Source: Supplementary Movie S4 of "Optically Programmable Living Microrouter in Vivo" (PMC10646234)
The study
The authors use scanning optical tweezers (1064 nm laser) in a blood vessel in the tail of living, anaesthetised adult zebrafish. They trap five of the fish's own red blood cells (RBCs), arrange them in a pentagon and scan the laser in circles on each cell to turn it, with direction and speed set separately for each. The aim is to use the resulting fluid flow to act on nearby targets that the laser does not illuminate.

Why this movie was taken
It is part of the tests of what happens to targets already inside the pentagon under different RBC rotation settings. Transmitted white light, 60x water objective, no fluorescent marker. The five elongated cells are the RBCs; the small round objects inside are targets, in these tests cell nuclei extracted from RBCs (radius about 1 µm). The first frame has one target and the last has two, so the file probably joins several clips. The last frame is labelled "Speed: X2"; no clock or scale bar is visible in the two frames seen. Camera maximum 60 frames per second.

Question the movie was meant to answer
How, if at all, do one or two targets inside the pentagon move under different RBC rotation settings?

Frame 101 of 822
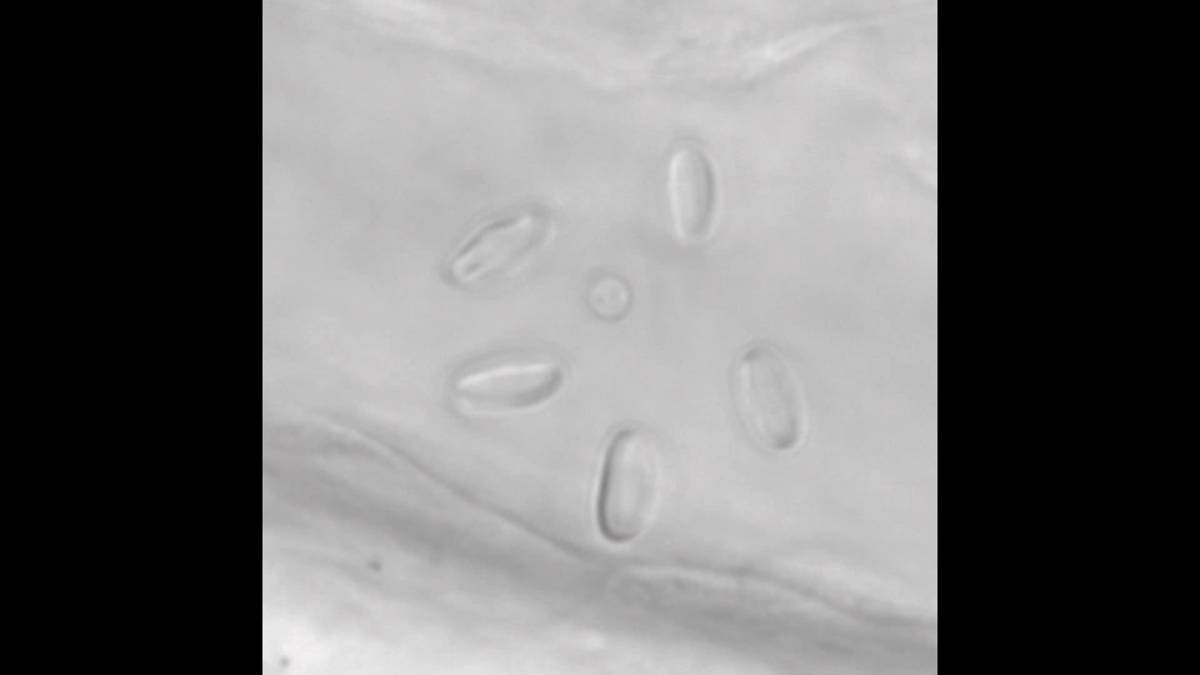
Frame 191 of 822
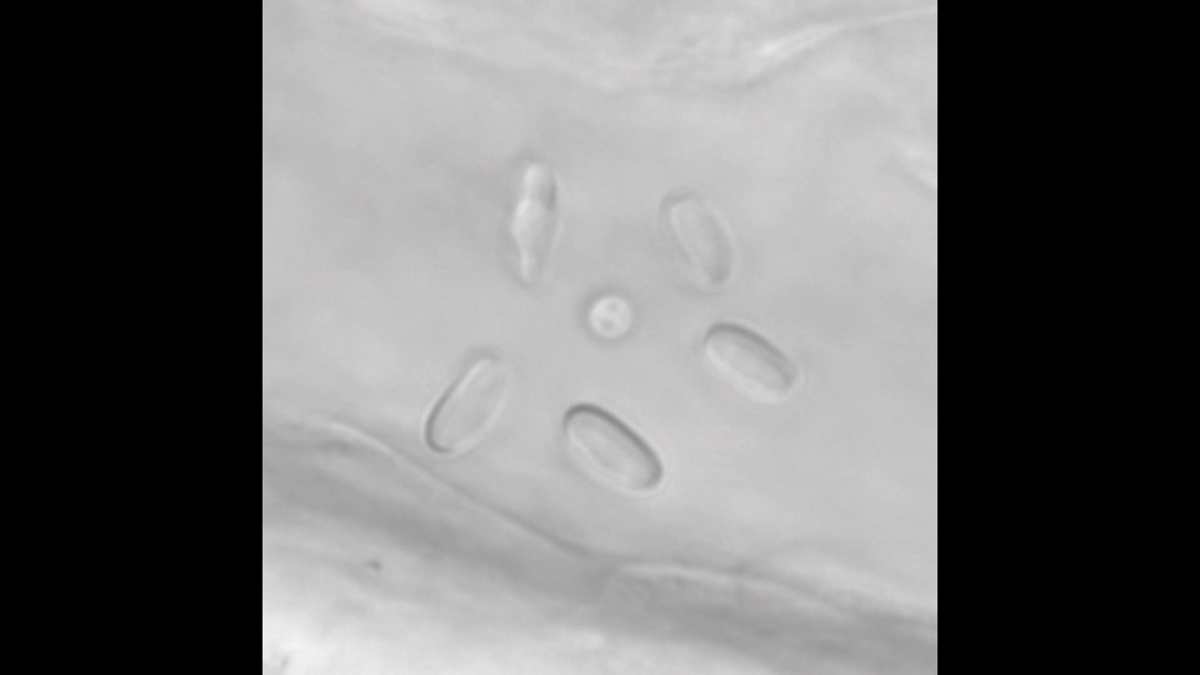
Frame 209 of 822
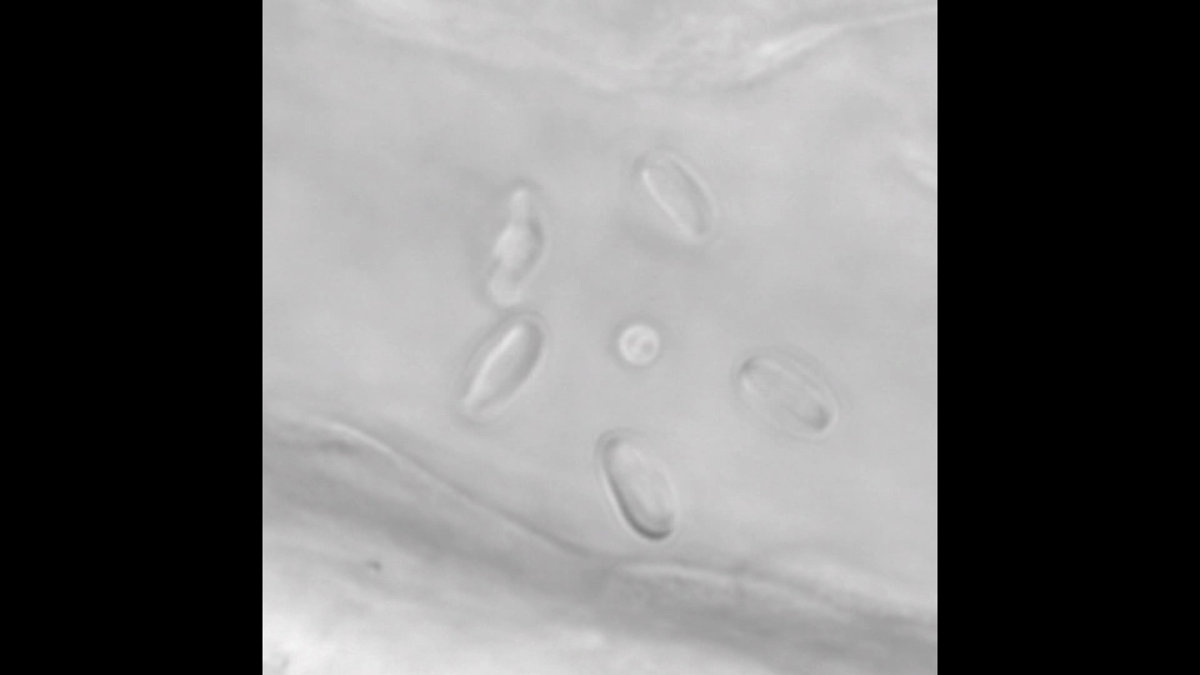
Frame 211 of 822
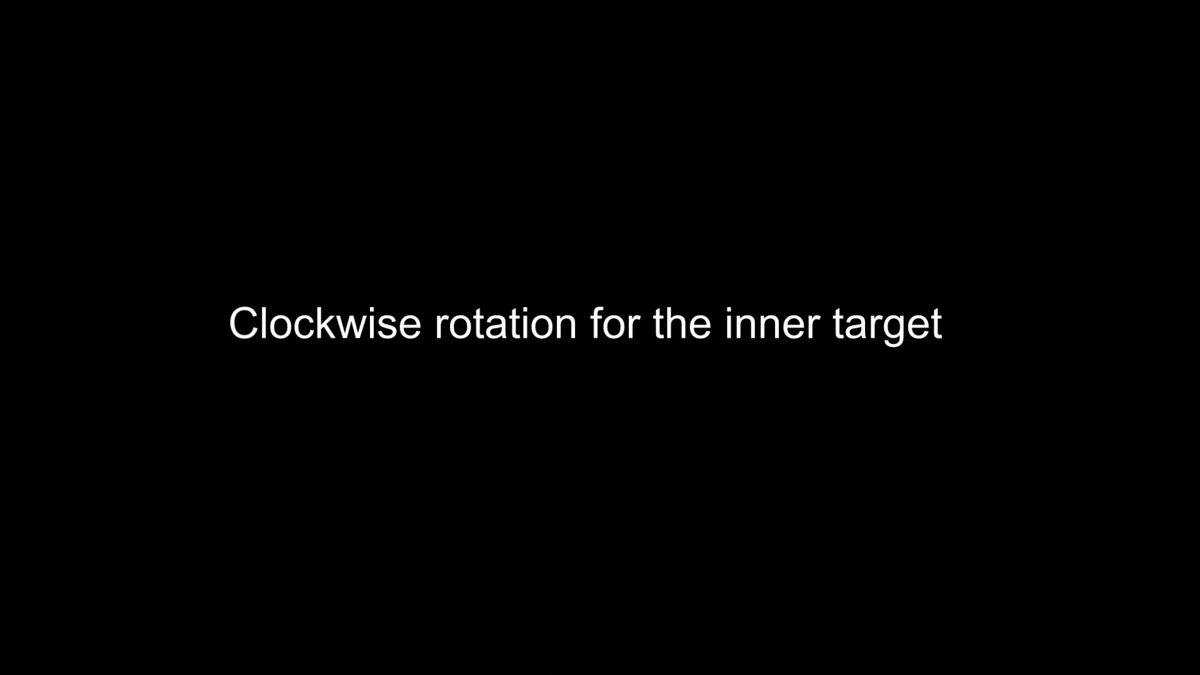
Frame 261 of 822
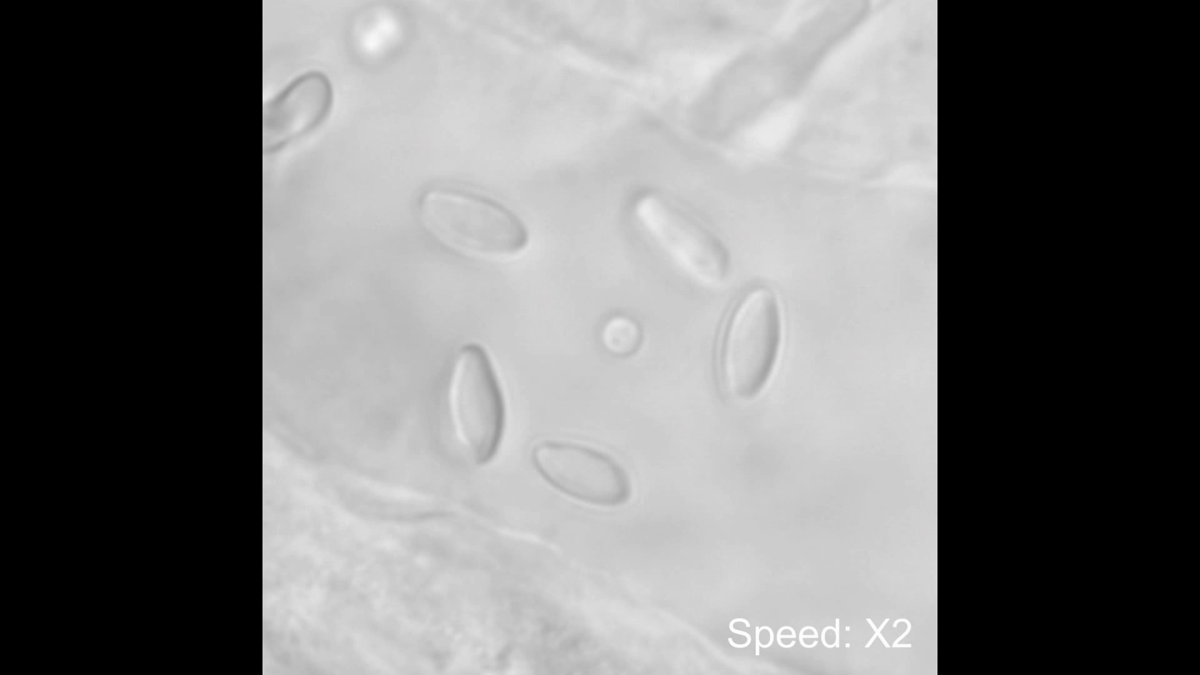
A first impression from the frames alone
The target's small stroke loops run opposite to the rotors, which a simple gear picture does not predict; the phase pattern of the five cells may set it. Frames and notes: in clip one the RBC centres circle clockwise and the target loops counterclockwise once per stroke; in clip two both senses reverse. Established knowledge: in unbounded Stokes flow, one circling force makes a nearby fluid element loop in the same sense as the force, so gearing explains the mean swirl but not opposite stroke loops. My rough reading of half-turn-apart frames (203 and 209; 261 and about 306) gives widely spread cell phases. In clip one, four of five phases lie near twice the cell's position angle around the ring. That spread nearly cancels the same-sense part of the summed flow and leaves the mirror-image part, which rotates the other way. Inference: the phases, possibly helped by wall confinement that makes the flow more dipolar, set the loop sense, while mean rotation sets the slow orbit. Phase would then be a second control, separate from speed and direction.

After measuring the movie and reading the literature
Cargo in cell ring loops against its rotors
In five of five measured stretches of film, a particle inside a ring of five laser-turned red blood cells made a small loop at the cells' turning rate but mainly in the opposite sense; the timing of the cells alone does not account for this in all five, and the cause is untested.

First, what could not be tested: no clip changes only the timing (phase) of the cells, vessel depth is unknown, and optical pull on the particle was not modelled. The cause therefore stays inferred.

What is seen is firm. Five red blood cells, each pushed round a small circle by a laser, stir a particle. In clip one the cells circle clockwise and the target loops anticlockwise with 13.9 px amplitude, against 4.3 px in the cells' sense; in clip two all senses reverse, 10.5 against 5.3 px. The target winds once per stroke in both. Opposite motion is also larger in three of three usable windows of movie S5, one not significant, making five of five. In S5 window two the winding falls short of one turn per stroke. A sixth target, in the last S4 clip, is unstable between its halves. The slow geared orbit that the reader assumed is not clear: it drifts clockwise in both clips.

The reader's cause is half supported. A circling push makes a same-sense flow that adds when cells move together, and a mirror-image flow that adds when phases step by twice the position angle. That pattern is strong in clip one and weak in clip two. In those two clips unbounded flow without cell spin does give opposite loops, so phase alone could suffice there. It fails in three of three S5 windows, and with spin also in clip one. In S5 windows two and three it predicts opposite/same ratios of 0.18 and 0.11; measured, 1.87 and 1.62.

Confinement is my preferred addition. One screening length raises explained variance over five windows from 0.24 to 0.79, with the right sense in four or five of five. Much limits this. The fit is in-sample, its gain is free, and it barely separates moderate from strong screening. It overpredicts the ratio in clips one and two. The small same-sense part there is about 100 degrees off. A dipole model matches the timing of eight of nine targets, but unbounded flow does as well in single-target windows; only the mixed-sense clip separates them. A parked target moves far less than predicted. Some S5 rotor phases are uncertain. A single wall fails in three of three S5 windows.

The paper already reports targets turning opposite to the cells and plots compact rings (Fig 3f), explained by steady swirl. Figures 4 and 5 were not opened. I found no stroke-loop, phase or confinement analysis in what I read. This is a modest new case of known physics.

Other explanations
(1) Phases alone, unbounded flow (strong form of the finding). For: without spin it gives the opposite sense in the two flagged clips (11.1 v 5.3; 4.5 v 1.8), and the full model does in clip 2 (2.8 v 0.7), so within the flagged clips alone phase is a sufficient account. Against: fails 3 of 3 S5 windows (opposite v same 1.3/7.1, 3.1/17.6, 4.6/12.6) and, with spin, clip 1 (4.8/6.3); S5 phase errors could weaken this. 0.15. (2) One nearby wall (Blake, height 60 px): right sense in 2 of 5 (clips 1, 2), wrong in 3 of 3 S5 windows. 0.08. (3) Cell spin: spin alone is 136-162 degrees out of phase in 4 of 5 windows, but only 28 in the fifth. 0.05. (4) Stray optical pull: should be about a quarter-turn out of step; inference, not modelled. 0.08. (5) Tracking or sampling artefact: both senses reverse with the rotors and windings match strokes in 2 of 2 clips. 0.04.

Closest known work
Nearest paper opened: PMC10646234, the source, same data and already reporting the opposite sense of the target. Left as new: the loop runs at the rotor rate, and its size can be set against rotor phases. PMC6418258 (opened, keyword passages): optically driven micro-rotors move untouched targets by sculpted flow under feedback; same principle, and the passages read treat spinning-rotor flow, not rotor phase or stroke loops. PMC10336088, PMC10444761, PMC7250860 (abstracts only): mean orbiting of free optical rotors; quasi-2D colloid correlations; phase patterns in cilia carpets. Mirror-image dipole flow in slits is established knowledge; my four searches found no paper applying it to this case.

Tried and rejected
Phase-only unbounded bead model; translation-only and spin-only versions; single-wall Blake images (no-slip checked); forward simulation from the first frame (path diverges; replaced by evaluation along the measured path). Misplaced target seeds were redone. Lost-target S5 frames and S5 clip 4 were excluded. X3 and X4 clips were not used, since faster playback may alias at the kept rate. Missing tests: phase changed alone, known vessel depth, optical force on the target, errors on rotor phases.

